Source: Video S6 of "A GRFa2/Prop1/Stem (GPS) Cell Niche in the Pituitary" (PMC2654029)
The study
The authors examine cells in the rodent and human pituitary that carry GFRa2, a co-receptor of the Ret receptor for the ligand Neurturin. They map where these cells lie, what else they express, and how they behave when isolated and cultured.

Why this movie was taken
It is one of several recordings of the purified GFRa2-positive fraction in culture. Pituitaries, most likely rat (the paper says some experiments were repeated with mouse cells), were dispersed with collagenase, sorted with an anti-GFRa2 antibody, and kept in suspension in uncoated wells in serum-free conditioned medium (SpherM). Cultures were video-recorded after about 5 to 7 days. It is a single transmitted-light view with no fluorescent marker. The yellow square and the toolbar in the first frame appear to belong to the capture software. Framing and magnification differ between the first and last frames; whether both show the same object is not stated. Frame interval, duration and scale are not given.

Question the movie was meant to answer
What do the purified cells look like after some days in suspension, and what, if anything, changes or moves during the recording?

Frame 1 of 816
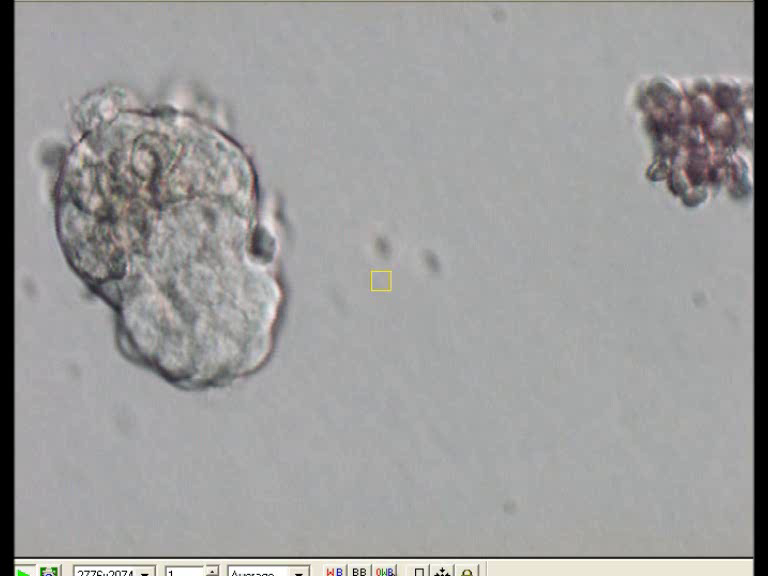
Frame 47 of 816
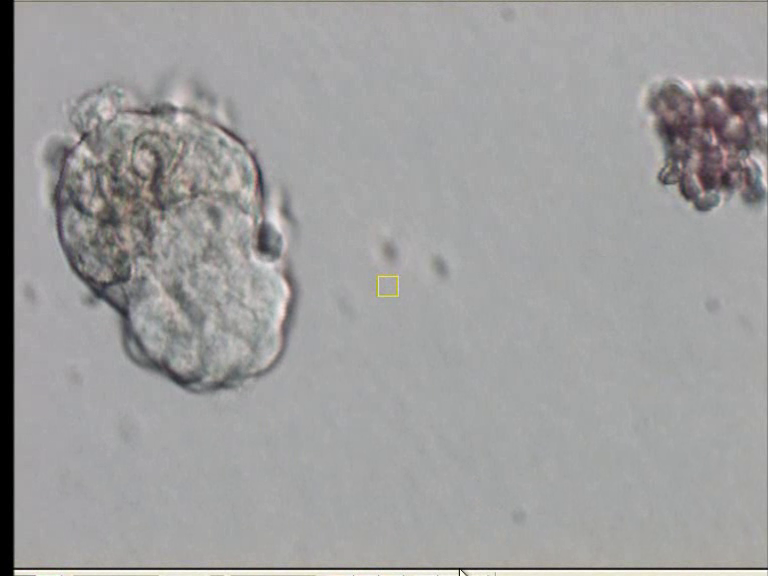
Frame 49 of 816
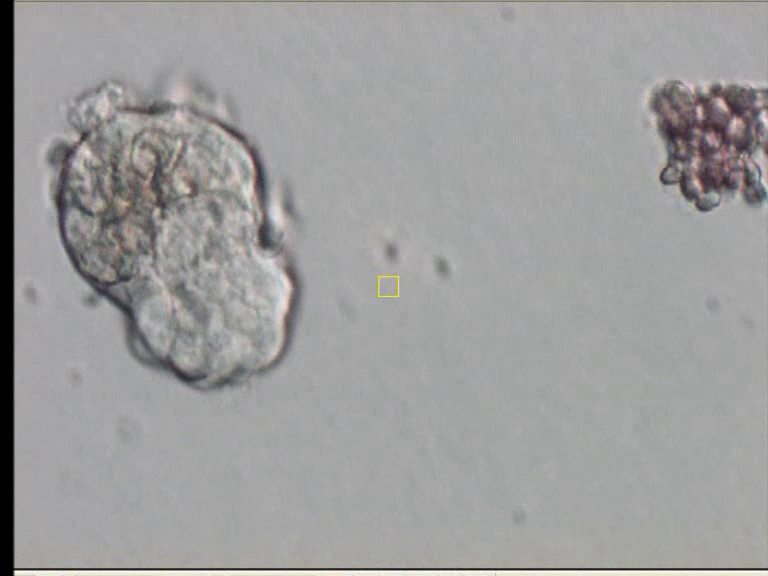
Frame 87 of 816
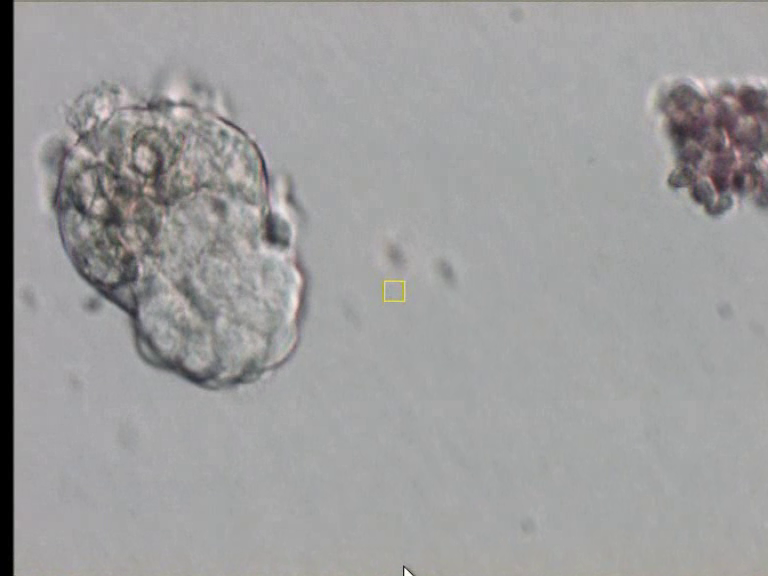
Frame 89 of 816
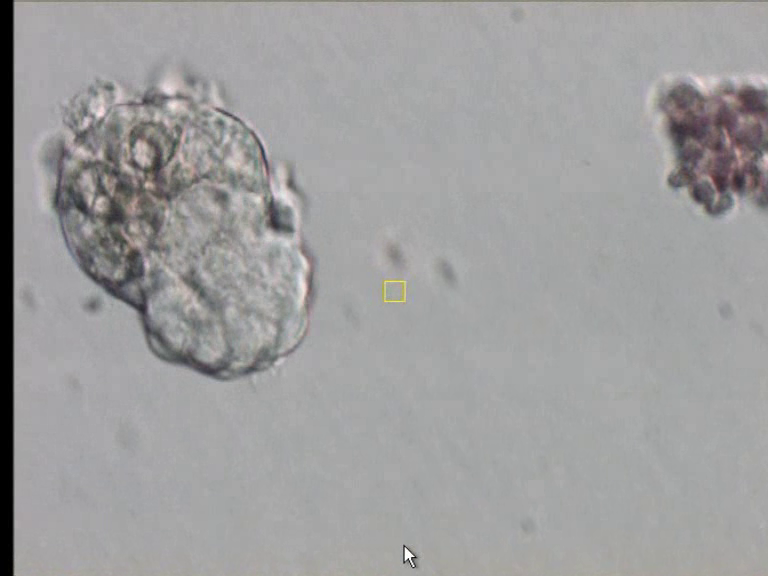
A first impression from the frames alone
The recording is probably near real time, so the turning would be fast. Seen: the first frame shows a live-looking camera toolbar, and a mouse pointer moves freely over the body in frames 24 to 140. The notes count about two-fifths of sampled images as exact repeats. Inference: this is what a screen capture of a camera preview refreshing more slowly than the video would give, not a time-lapse. If the file plays at an ordinary video rate, about 280 degrees would take tens of seconds. Established: coherent rotation of cell clusters by crawling or cortical flow usually takes minutes to hours, while motile cilia can turn a body within seconds. The notes treated the time base as unknown, so this would be the strongest available discriminator of motor. Caveat: the pointer could be moving over playback of a stored sequence.

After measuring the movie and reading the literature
Screen recording suggests the pituitary ball turns within seconds
In this one movie, pointer and image timing show a zoomed screen recording of a microscope camera window rather than an ordinary time-lapse, so the pituitary cell ball probably made about three quarters of a turn in roughly half a minute, although replay of a stored sequence cannot be excluded.

A ball of purified pituitary cells turns 281 degrees in this movie. Crawling cells usually need minutes to hours for that, beating cilia only seconds, so the clock matters. Two tests that would settle it could not be run: reading the file's frame rate, and checking a time-stamped recording. A third, indirect test did not favour a live image and is given below.

The observation holds for this one movie. Frame 1 shows camera controls, and the yellow box shifts and grows steadily, so a slow digital zoom of about 1.4 times was added afterwards; the apparent enlargement is not growth. With the zoom removed, the cell image is held in 42% of sampled intervals, though never pixel-identical. One of every five sampling positions is held in 82 of 82 cases, so two pictures were recorded per five file frames. The pointer is still in 6 of 6 such positions. In 4 of its 10 large steps it moves 28 to 57 pixels while the cell image is frozen. This is a screen recorder watching a pointer and a slower image window, not a conventional time-lapse. The same rhythm appears in S3 but not in S7, and could not be tested in S4 or S5.

The seconds are inferred. Two in five matches a 10 Hz recording in a 25 fps file, 33 s in all. One pointer reach of about six slots suggests 15 to 55 s; a single reach is weak evidence. At 33 s the turn averages about 9 degrees per second.

The counter-evidence: if live pictures were dropped, the body should jump further after longer freezes. Overall it does not (rho 0.08, p 0.23), though after three-slot gaps the step is 1.6 times larger (n=12). The update rate also changes from 61% to 80%. Display buffering could explain this, but so could replay of a stored sequence, which stays open at about 0.18. I put a turn within tens of seconds at 0.68.

The motor is untested: no beating cilia were measured on this body, and my flicker test missed the cilia that the authors caption in S3. The authors already report cilia and active movements, caption this movie 'Compact spheroid with cilia' and another as 'moving fast', and mark cilia in Fig 4. Fig S3 adds no timing; Methods S1 was not available. The nearest opened paper describes ciliated nasal spheroids that spin. What is left as new is one inferred rate for one spheroid, of low interest.

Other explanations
Playback of a stored, perhaps sped-up, sequence in the window: not excluded, about 0.18. For: steps do not grow with freezes. Against: camera controls and metering box, no frame counter or time stamp visible, 'video-recorded' in Methods. Not decisive.
Recording sped up or slowed more than 3x in editing: about 0.12; constrained only by one pointer reach.
Conventional time-lapse without a screen recorder: under 0.02, because the pointer is sampled on the image lattice and moves smoothly.
Irregular live preview with display buffering: compatible with the weak step-versus-freeze relation and the 61 to 80% change in update rate; part of the best explanation, not shown.
Motor other than cilia (crawling, cortical flow): disfavoured only if near real time; not tested.
Drift, flow or dish movement: floor specks move about 20-30 px while the body turns 281 deg, against stage motion; local medium flow is not excluded.

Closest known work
PMC2654029 (opened): same movie; reports cilia and active movement; no time base or turning rate in the passages read.
PMC5364668 (opened): nearest behaviour. Healthy nasal explant spheroids 'where the ciliary movements made the spheroid spin around its own axis'; different tissue.
PMC12467051 (opened): human airway CiliaBots; cilia-driven rotation and translation quantified; engineered tissue.
PMC10811512 (opened): Anthrobots, cilia-powered circular and linear movers from human airway.
PMC8187229 (abstract only): simulated ciliated swimmers that spin.
Left as new: only an inferred turning rate for one pituitary spheroid.

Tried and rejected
Pixel-identical repeats: none (0/407). Pointer template matching gave many false hits in flat areas and was replaced by a white-blob finder; some white-blob hits after frame 200 are doubtful and were not used. Step size against freeze length did not separate live from stored. A fixed preview rate is contradicted by the 61 to 80% change. The 2-in-5 lattice is absent in S7. Cilia: no flicker hot spot at one pole of S3 above zoom residuals, although the authors caption beating cilia there, so this test is insensitive; S7 shows discrete flickering patches but no clear beat peak; not measured on the S6 body. First flow run gave no output, redone at half resolution. S5 centroid track unreliable, not used.

